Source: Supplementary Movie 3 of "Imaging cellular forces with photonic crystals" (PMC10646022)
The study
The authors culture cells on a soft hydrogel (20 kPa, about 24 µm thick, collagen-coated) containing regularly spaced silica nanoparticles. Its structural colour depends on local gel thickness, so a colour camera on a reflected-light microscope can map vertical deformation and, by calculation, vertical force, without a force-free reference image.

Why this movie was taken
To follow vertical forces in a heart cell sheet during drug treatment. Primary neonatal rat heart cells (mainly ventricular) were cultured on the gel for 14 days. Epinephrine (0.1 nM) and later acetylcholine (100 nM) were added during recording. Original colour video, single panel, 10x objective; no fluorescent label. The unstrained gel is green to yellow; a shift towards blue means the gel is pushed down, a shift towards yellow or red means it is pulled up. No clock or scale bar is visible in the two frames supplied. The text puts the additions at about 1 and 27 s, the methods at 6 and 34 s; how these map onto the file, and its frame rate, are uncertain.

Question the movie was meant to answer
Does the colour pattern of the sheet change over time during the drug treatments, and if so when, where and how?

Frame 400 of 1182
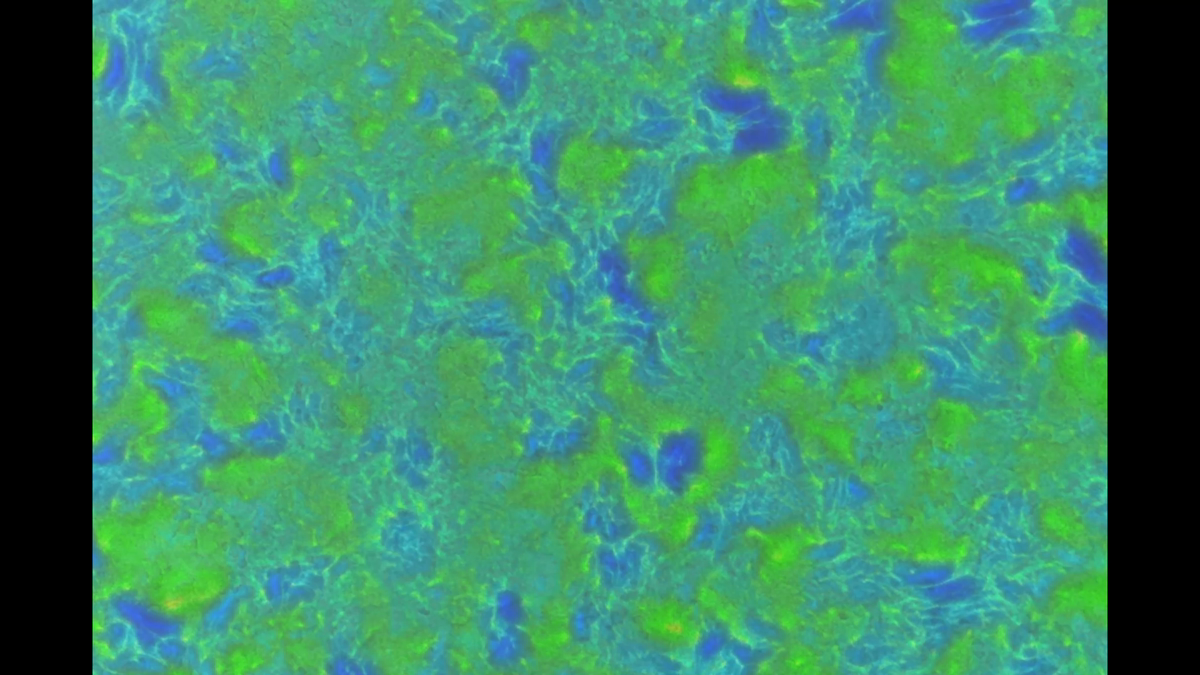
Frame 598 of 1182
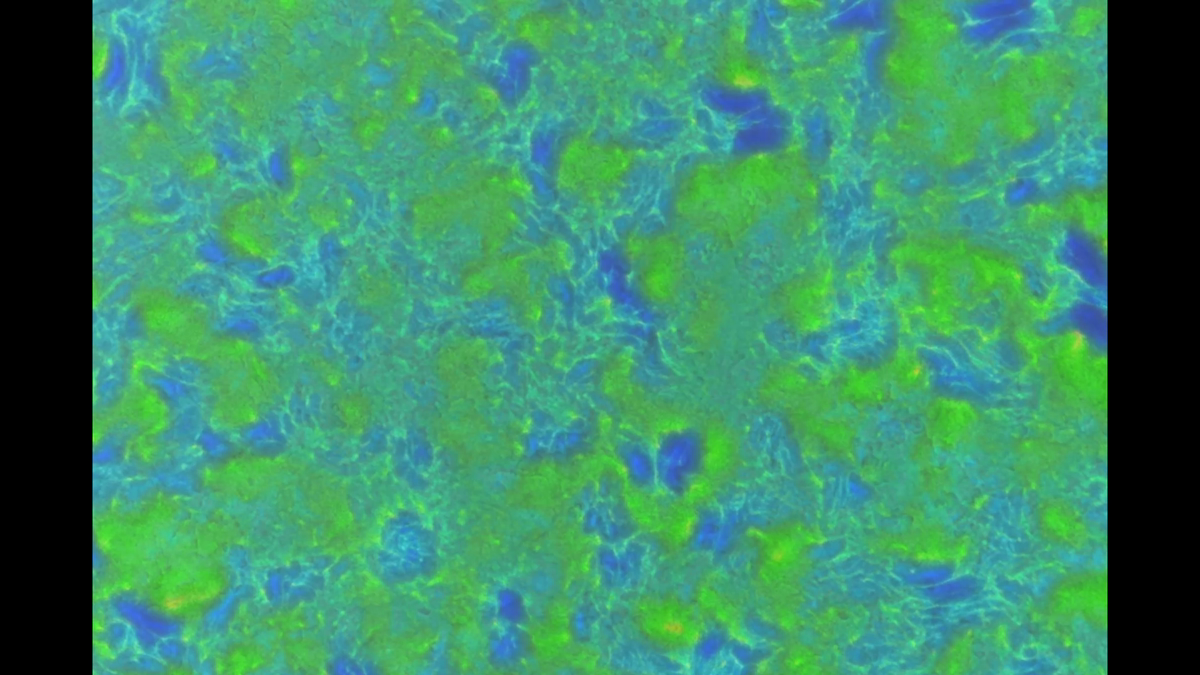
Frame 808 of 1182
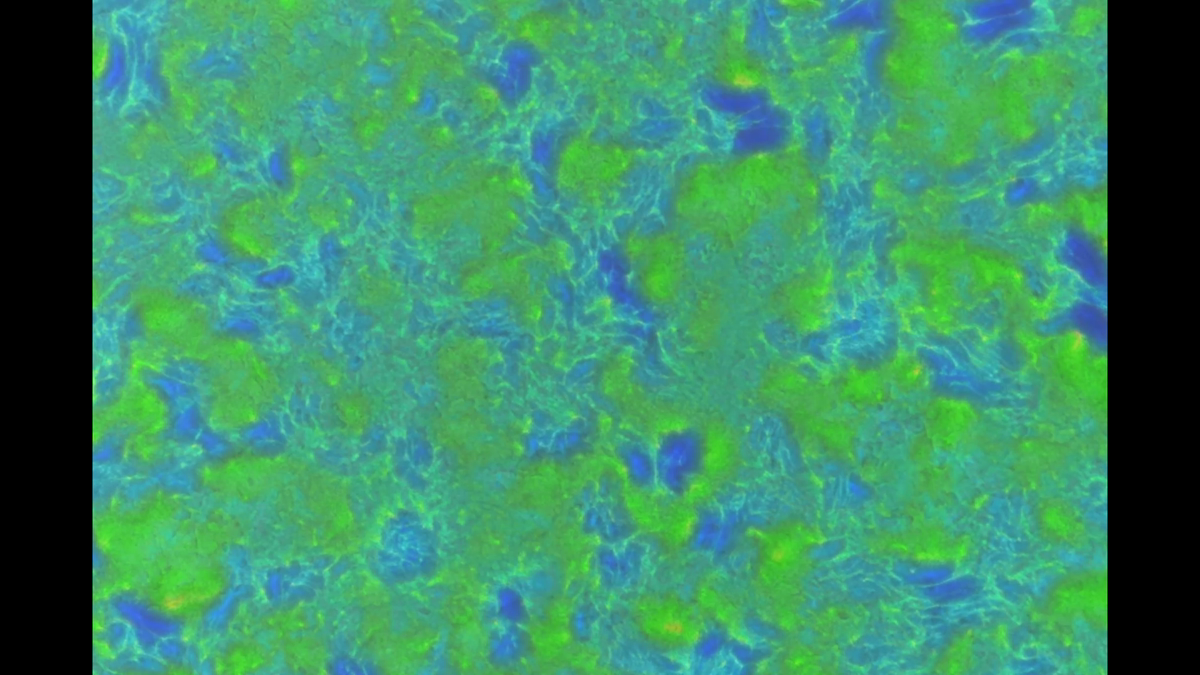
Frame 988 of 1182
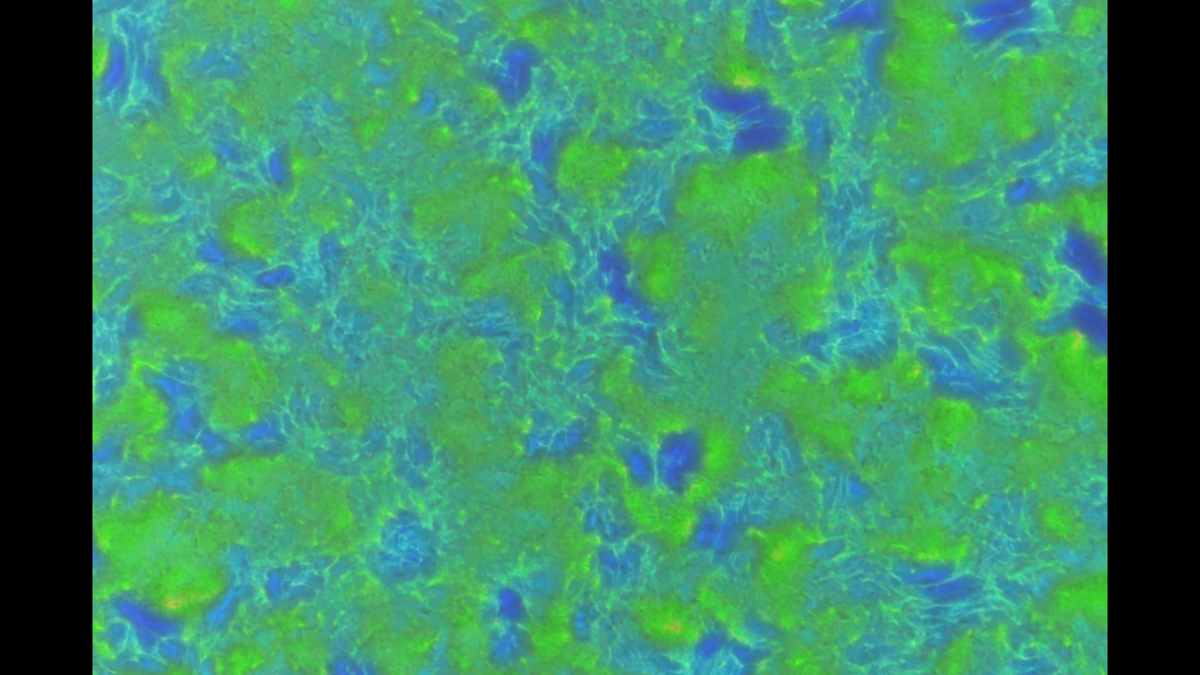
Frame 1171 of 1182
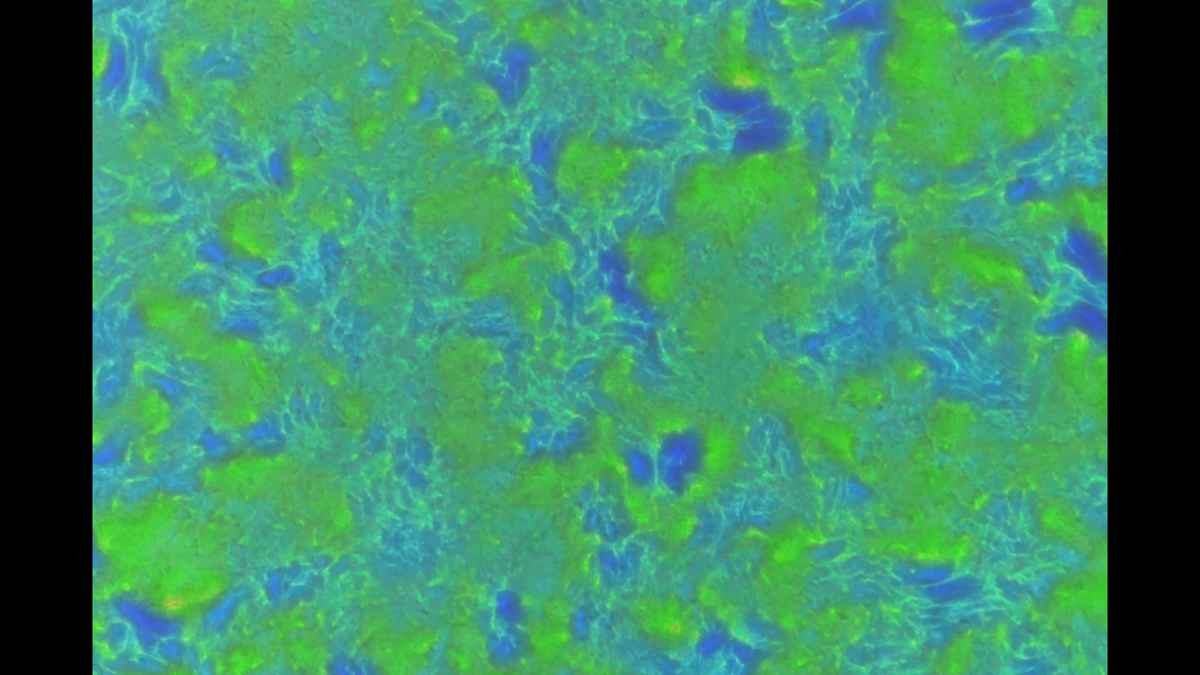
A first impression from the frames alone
The patch's resting level drifts opposite to its own twitch and stays there after beating stops. Seen: each contraction mainly lifts the gel under this patch, yet between beats the gel sinks further as beating goes on (compare relaxed frames 368, 569, 769 and 1003). It is still pressed down at 1171, about 170 frames after the last beat. Inference: this cuts against the notes' leading explanation. If these myocytes only relaxed incompletely, their floor should creep toward the contracted, lifted state. A water-filled gel under a mean upward pull should also tend to swell rather than thin. Untested possibilities are upward-pulling adhesions slipping or releasing during repeated twitches, a lasting redistribution of tension to neighbouring cells, or lateral fluid flow driven by surrounding groups. The patch mixes lifted and depressed sites, so the mismatch must be shown locally.

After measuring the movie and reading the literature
Heart sheet patch sinks although beats lift it
In one recording of a drug-treated heart cell sheet, the gel under the largest beating patch sank slowly over about 26 seconds of beating although each beat lifted it, while at 9 of the 12 sinking spots the beat itself pushed down as well; the cause was not tested.

A heart sheet that had stopped beating was given epinephrine, beat about 40 times and stopped. Does the gel under its large right-hand patch slowly sink although each beat lifts it?

It does, in this one recording. At the patch core a beat shifts the colour about +6 nm (up), while the resting level falls about 10 nm and even the peaks end below the original rest level. Twitch and drift maps from separate frames correlate at -0.54 in the patch. Focus, field shift and pre-beat drift do not explain it, and a blue-to-green ratio gives the same signs. A steadily beating 7-day sheet shows no such drift, but it has no drug and no onset.

The claim must be narrowed. Of 12 sinking cores, chosen because they sink, two (both in the right patch) clearly twitch up, one weakly, and nine twitch down with their drift. Nor is the sunken state simply held: the cores recover 17-75% in about 5 s, while the wider patch goes on sinking.

The mechanism is untested; the file holds no calcium, myosin or adhesion label and no inhibitor. The first reader is right that a fixed force pattern left partly on cannot press down where the beat lifts. Slipping adhesions fit the patch poorly, since its sunken surface stays slightly gathered inward (-1.25% in area, against -6.1% per beat). A passive gel could lower the floor by roughly the mean lift, about 3 nm, yet the waveform averages -4.9 nm (inference, assuming a linear gel). I lean, at about even odds, to a slow rise in resting contraction that presses these centres down, with a twitch of different vertical shape on top. Evidence against this is real: only 3 of 8 centres tested show residual gathering and one spreads; decaying tone should not let the wider patch sink further; and systole carries extra brightness, so the height of the lift is uncertain.

The source paper reports the rising static stress, and its Figs 4f and 4g show the right patch in opposite colours; the text says only that the areas coincide and suggests hysteresis. Slow tension beside the beat is known in heart cells, and rate and adrenergic drive raise calcium levels. What is left as new is stating the sign mismatch in one patch, and its limits. Blebbistatin, a gel-only step-load control and repeat recordings would decide it.

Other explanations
1. Incomplete relaxation with a fixed force pattern: fails in the right patch, whose floor should creep up; remains possible at the 9 of 12 down-twitching cores. The continued sinking when beating stops partly fits release of a residual lift. About 12%.

2. Passive gel fluid loss or creep: a linear passive gel whose slow and fast responses share a sign could lower the floor by at most about the mean twitch lift (about 3 nm), but the late waveform at (159,386) averages -4.9 nm. That bound is inference; nonlinear gel or three-dimensional flow is not excluded. Fitted time constants (5-200 s) do not agree across sites. For: the lag itself, and continued creep of the wider patch. Movie 2, already in steady state, is no test. About 12%.

3. Adhesion slip or release of upward pull: predicts lateral spreading and no recovery. Against in the right patch (convergent, some recovery). One of 8 centres does spread, so it is not excluded there. About 6%.

4. Tension passed between neighbours: quiet areas rise about 0.5 nm and depressed pixels about 1 nm, as this would predict; the map cannot separate it from the best guess. About 12%.

5. Optical effect (tilt, cell thickness, brightness): unlikely for the drift, which stays near the colour curve with no lasting sharpness change; possible for part of the twitch lift. About 8%.

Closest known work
Nearest: PMC10646022 (opened; source): same recording, static stress rise, maps 4f and 4g with the opposite colours. Left as new: saying that the signs differ in the right patch, the count of where they do not (9 of 12 cores), and the lateral convergence measurement.

PMC5807060 (opened passages): fast cardiac plus slow non-muscle myosin contractions; PMA raises diastolic pillar displacement without changing twitch strength. Differs: in-plane pillars, 30 min PMA, no vertical sign.

PMC8196160 (opened passages): interference imaging of beating neonatal cardiomyocytes; force as indented volume; nifedipine lowers amplitude and, by 20%, baseline. Differs: no opposite-signed baseline in the passages read.

PMC5556151 (opened passages): rate raises diastolic calcium, isoprenaline raises average calcium. No substrate mechanics.

PMC10487756 (opened passages): AFM normal and lateral force correlate and fall with pacing rate; baseline subtracted.

PMC5874032 (opened passages): traction in engineered rat cardiac tissue; nothing on resting drift in the passages read.

PMC13335583 (search abstract only): viscoelastic substrates can make elastic traction formulas misread forces; relevant to rival 2.

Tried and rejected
- Drift opposite to twitch as a general rule: rejected, 9 of 12 cores share the sign.
- Patch-level lateral divergence as predictor of drift: no clear link (drift against post-beating divergence 0.05 to 0.22); 1 of 8 centres diverges.
- Single leaky-integrator fit per core: R2 0.87-0.98, best time constant 5 to 200 s; longer than the recovery estimate at the up-twitching cores (80 against 20, 40 against 27, 200 against 10 s) and within about threefold elsewhere.
- Reversal from lift to press within the first long beat: only a fall in lift at two cores, confounded with relaxation; not used.
- Frame shift, focus, illumination and shared-frame regression: checked, not the cause of the drift.
- Searches for a published opposite-signed resting drift found none.

